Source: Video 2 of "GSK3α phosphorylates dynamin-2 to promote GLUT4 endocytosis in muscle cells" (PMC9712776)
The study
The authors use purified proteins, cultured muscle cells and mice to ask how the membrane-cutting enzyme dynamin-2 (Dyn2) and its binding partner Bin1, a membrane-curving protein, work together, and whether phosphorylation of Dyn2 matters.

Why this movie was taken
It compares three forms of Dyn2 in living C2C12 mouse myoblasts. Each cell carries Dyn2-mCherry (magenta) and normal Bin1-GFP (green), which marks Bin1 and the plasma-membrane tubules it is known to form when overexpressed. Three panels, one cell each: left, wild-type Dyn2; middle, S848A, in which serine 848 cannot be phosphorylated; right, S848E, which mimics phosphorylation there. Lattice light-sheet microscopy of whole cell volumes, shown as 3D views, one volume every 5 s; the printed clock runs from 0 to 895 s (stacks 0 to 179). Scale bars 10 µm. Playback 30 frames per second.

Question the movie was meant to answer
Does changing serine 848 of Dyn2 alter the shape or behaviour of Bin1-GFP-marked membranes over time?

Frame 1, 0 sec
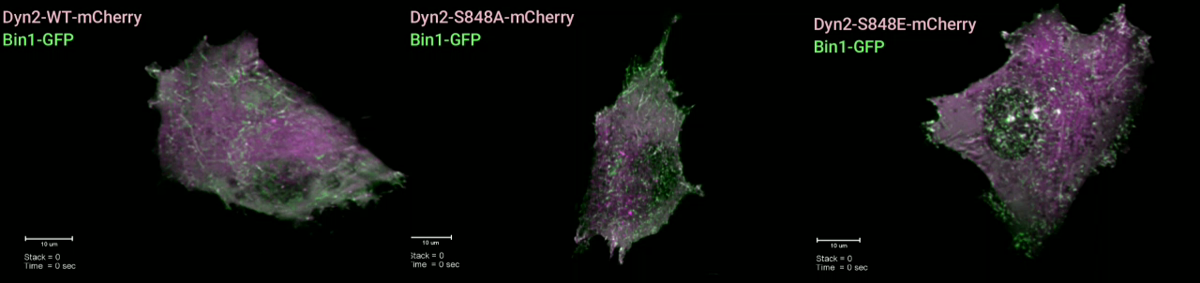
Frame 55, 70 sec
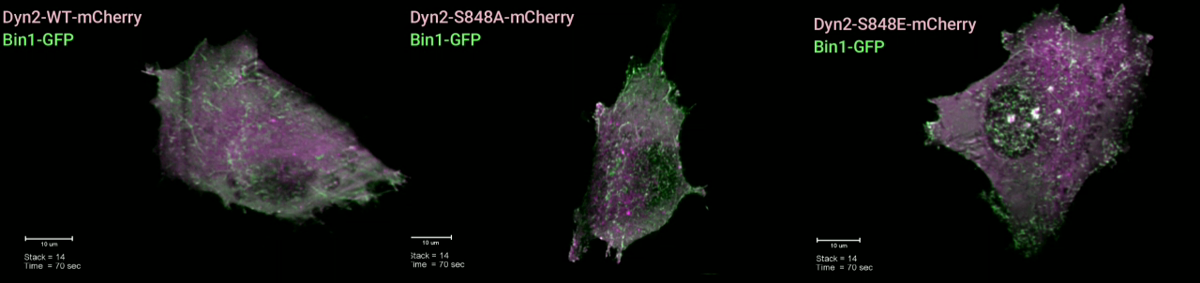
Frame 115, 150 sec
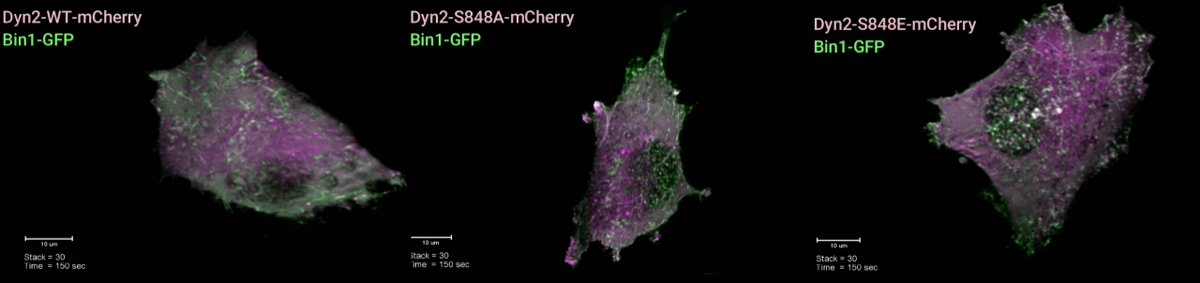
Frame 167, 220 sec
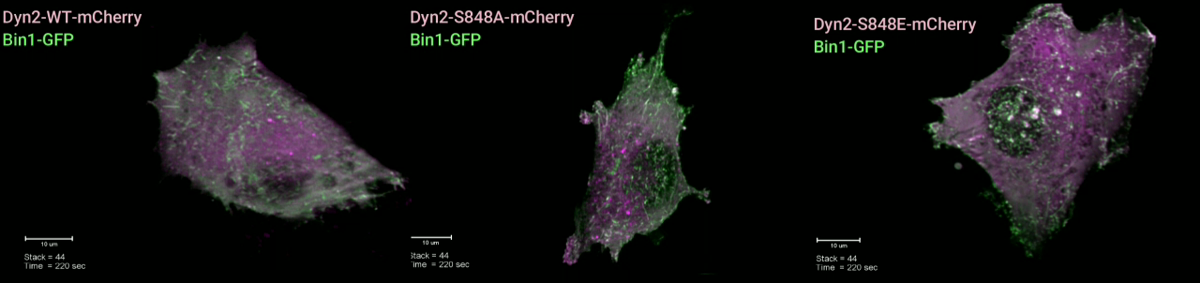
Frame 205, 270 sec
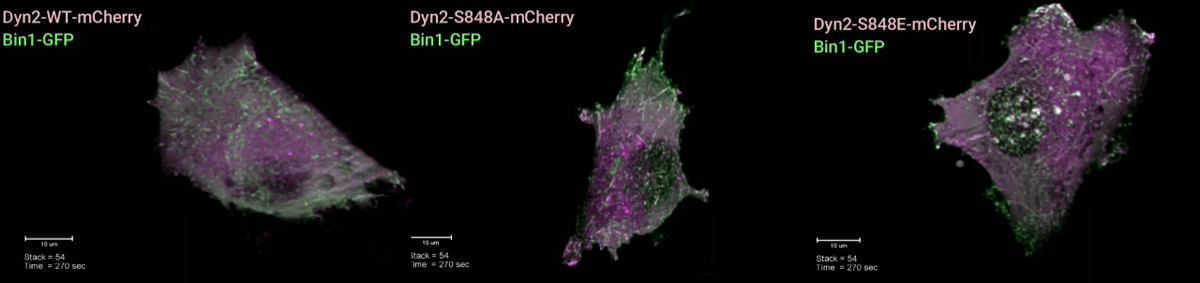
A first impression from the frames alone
Several Dyn2-Bin1 clusters light up repeatedly at fixed sites while the nucleus slides several micrometres past them. Seen: in the close-ups, a small constellation of bright sites holding both proteins reappears at nearly the same field positions through the movie. Two sites about 5 µm apart are traceable from 0 s to near the end. Two or three farther from the nucleus return repeatedly, for example at about 255-270, 455-495, 560 and 645-895 s. Over the same time the nuclear outline shifts a few micrometres toward this side. The spot that starts clearly outside the nucleus therefore ends on its border, and the one that starts on the border ends inside the outline. By eye, the sites drift far less than the nucleus. The notes read these clusters as endosomes that gather and separate, but free endosomes would be expected to wander over 15 min. Inference: these may be anchored hubs on the plasma membrane, such as long-lived clathrin plaques, podosome-like adhesions or tubule-nucleating sites, that gain and lose coat in place. Dyn2 at plaques and podosomes in muscle-lineage cells is known from other work. Objects stuck to the coverslip could also fix the positions.

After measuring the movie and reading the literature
Dynamin-Bin1 spots stay put while nucleus slides past
In one mouse muscle precursor cell, about 15 one-micrometre spots holding both dynamin-2 and Bin1 keep nearly the same positions for minutes, five of them for the whole 15 minutes, while the nucleus slides about 4 micrometres past them; what holds them in place was not tested.

What cannot be tested comes first. The movie is a fixed-view rendering without depth or markers, so attachment to the substrate, ventral position and identity are inferences, and with one cell per form nothing can be said about serine 848.

The observation itself holds in one of the three cells. Averaging 180 volumes of the S848E cell leaves about fifteen spots, about 1 µm wide, in both channels. Shuffling the volumes removes them (largest shuffled peak 9.2, observed 100). Tracked without a leash, 14 of 15 end within 0.51 µm of their start, 12 of 15 are followed for at least 300 s and five for all 895 s. Of 205 ordinary puncta none lasts 300 s, and the 28 that last a minute end a median 0.89 µm away. The sites were chosen for persistence, so the lifetime contrast is partly built in; the split test is not. There, places picked in the first five minutes are bright in the last five, unless displaced. Meanwhile the nucleus shifts about 4 µm, so one spot passes from outside to just inside its border.

Two points narrow the claim. First, flashing is not general: four sites are lit at least 96% of the time, others come and go, and most of the 15 re-ignitions are from two flickering sites. Second, the difference from other cells appears over 15 min (11 peaks above 3 SD, WT 0, S848A 1) but shrinks over 5 min (10-14, against 3-11 and 3-6). Video 1 cells show 6-19 such peaks over 5 min. Fixed spots lasting a few minutes are therefore common, and only 8 of 15 early places remain clearly bright late.

Anchored surface hubs fit best. Free endosomes are excluded and nothing comparable in two colours lies outside the cell, but tethered vesicles, pinned aggregates and debris confined beneath the cell remain. The kind is known: BIN1 and DNM2 meet at podosome rings (PMC7070051), clathrin plaques and hot spots stay for minutes at fixed places on the adherent surface (PMC2731173), and Bin1 rings launch tubules in myotubes (PMC10281672). What is left as new is their stillness under a moving nucleus in a myoblast, in one cell.

The paper uses the movie for tubule fission. Fig. S2D shows this cell with bright spots unmarked and an inset elsewhere; Figs 2, 3 and 5 do not address them.

Decisive next step: read depth in the raw volumes, then image actin, clathrin and paxillin in several cells of each form for 15 min.

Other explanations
Tethered endosomes or vesicle clusters (about 15%): S848E favours vesicular Bin1. Not excluded, as a tethered organelle could be equally still. Freely moving ones are excluded for these sites.
Overexpression aggregates pinned to cortex or substrate (about 10%): not excluded; both proteins are overexpressed in a single cell.
Debris under the cell (about 8%): explains stillness. Outside the cell no fixed two-colour spot exceeds 5.1 units against 100 at the brightest site (one green-only value of 14.7 lies near the lower cell tip). Sites also appear or vanish in mid-movie. But debris could lie only under the cell and be coated by it.
Camera or compression artefact (<2%): independent traces and two-colour changes.
Carried by the nucleus: excluded. Chance alignment: excluded for the group, not for the weakest site.

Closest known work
PMC7070051 (opened), nearest: BIN1 recruits DNM2 at podosome rings (0.5-2 µm) in live fibroblasts. Same: both proteins at micrometre-sized surface sites. Differs: fibroblasts on fluid RGD membranes, actin marked.
PMC2731173 (opened): clathrin plaques and hot spots on the adherent surface, plaques 2-16 min. Same: fixed place, lifetime, repeats. Differs: clathrin/AP2, not Bin1, not muscle.
PMC10281672 (opened): Bin1/caveolin-3 rings that launch tubules in live myotubes. Same: Bin1 platforms. Differs: rings, myotubes, Dyn2 kinetics not found in the passages read.
Abstracts only: PMC3857171 (dynamin at invadosomes), PMC2572840 (podosome-like puncta in myoblasts).
Left as new: stillness of joint Dyn2-Bin1 spots for minutes in a myoblast while the nucleus passes, in one cell.

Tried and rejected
Red-threshold nuclear masks leaked; a right-edge fit gave -1.4 µm, opposite to the left edge, and is attributed to the sites and bright speckle inside the outline; replaced by masked ellipse. Ratio mask crashed. Phase correlation for cell drift had errors 0.91-0.98 and is not used, so local flow of the cortex was not measured. No ring in averaged profiles. No shared rhythm. The comparison of panels by raw units overstated the contrast; SD units and 5-min windows narrow it. The first Video 1 rerun ran out of memory and was repeated.

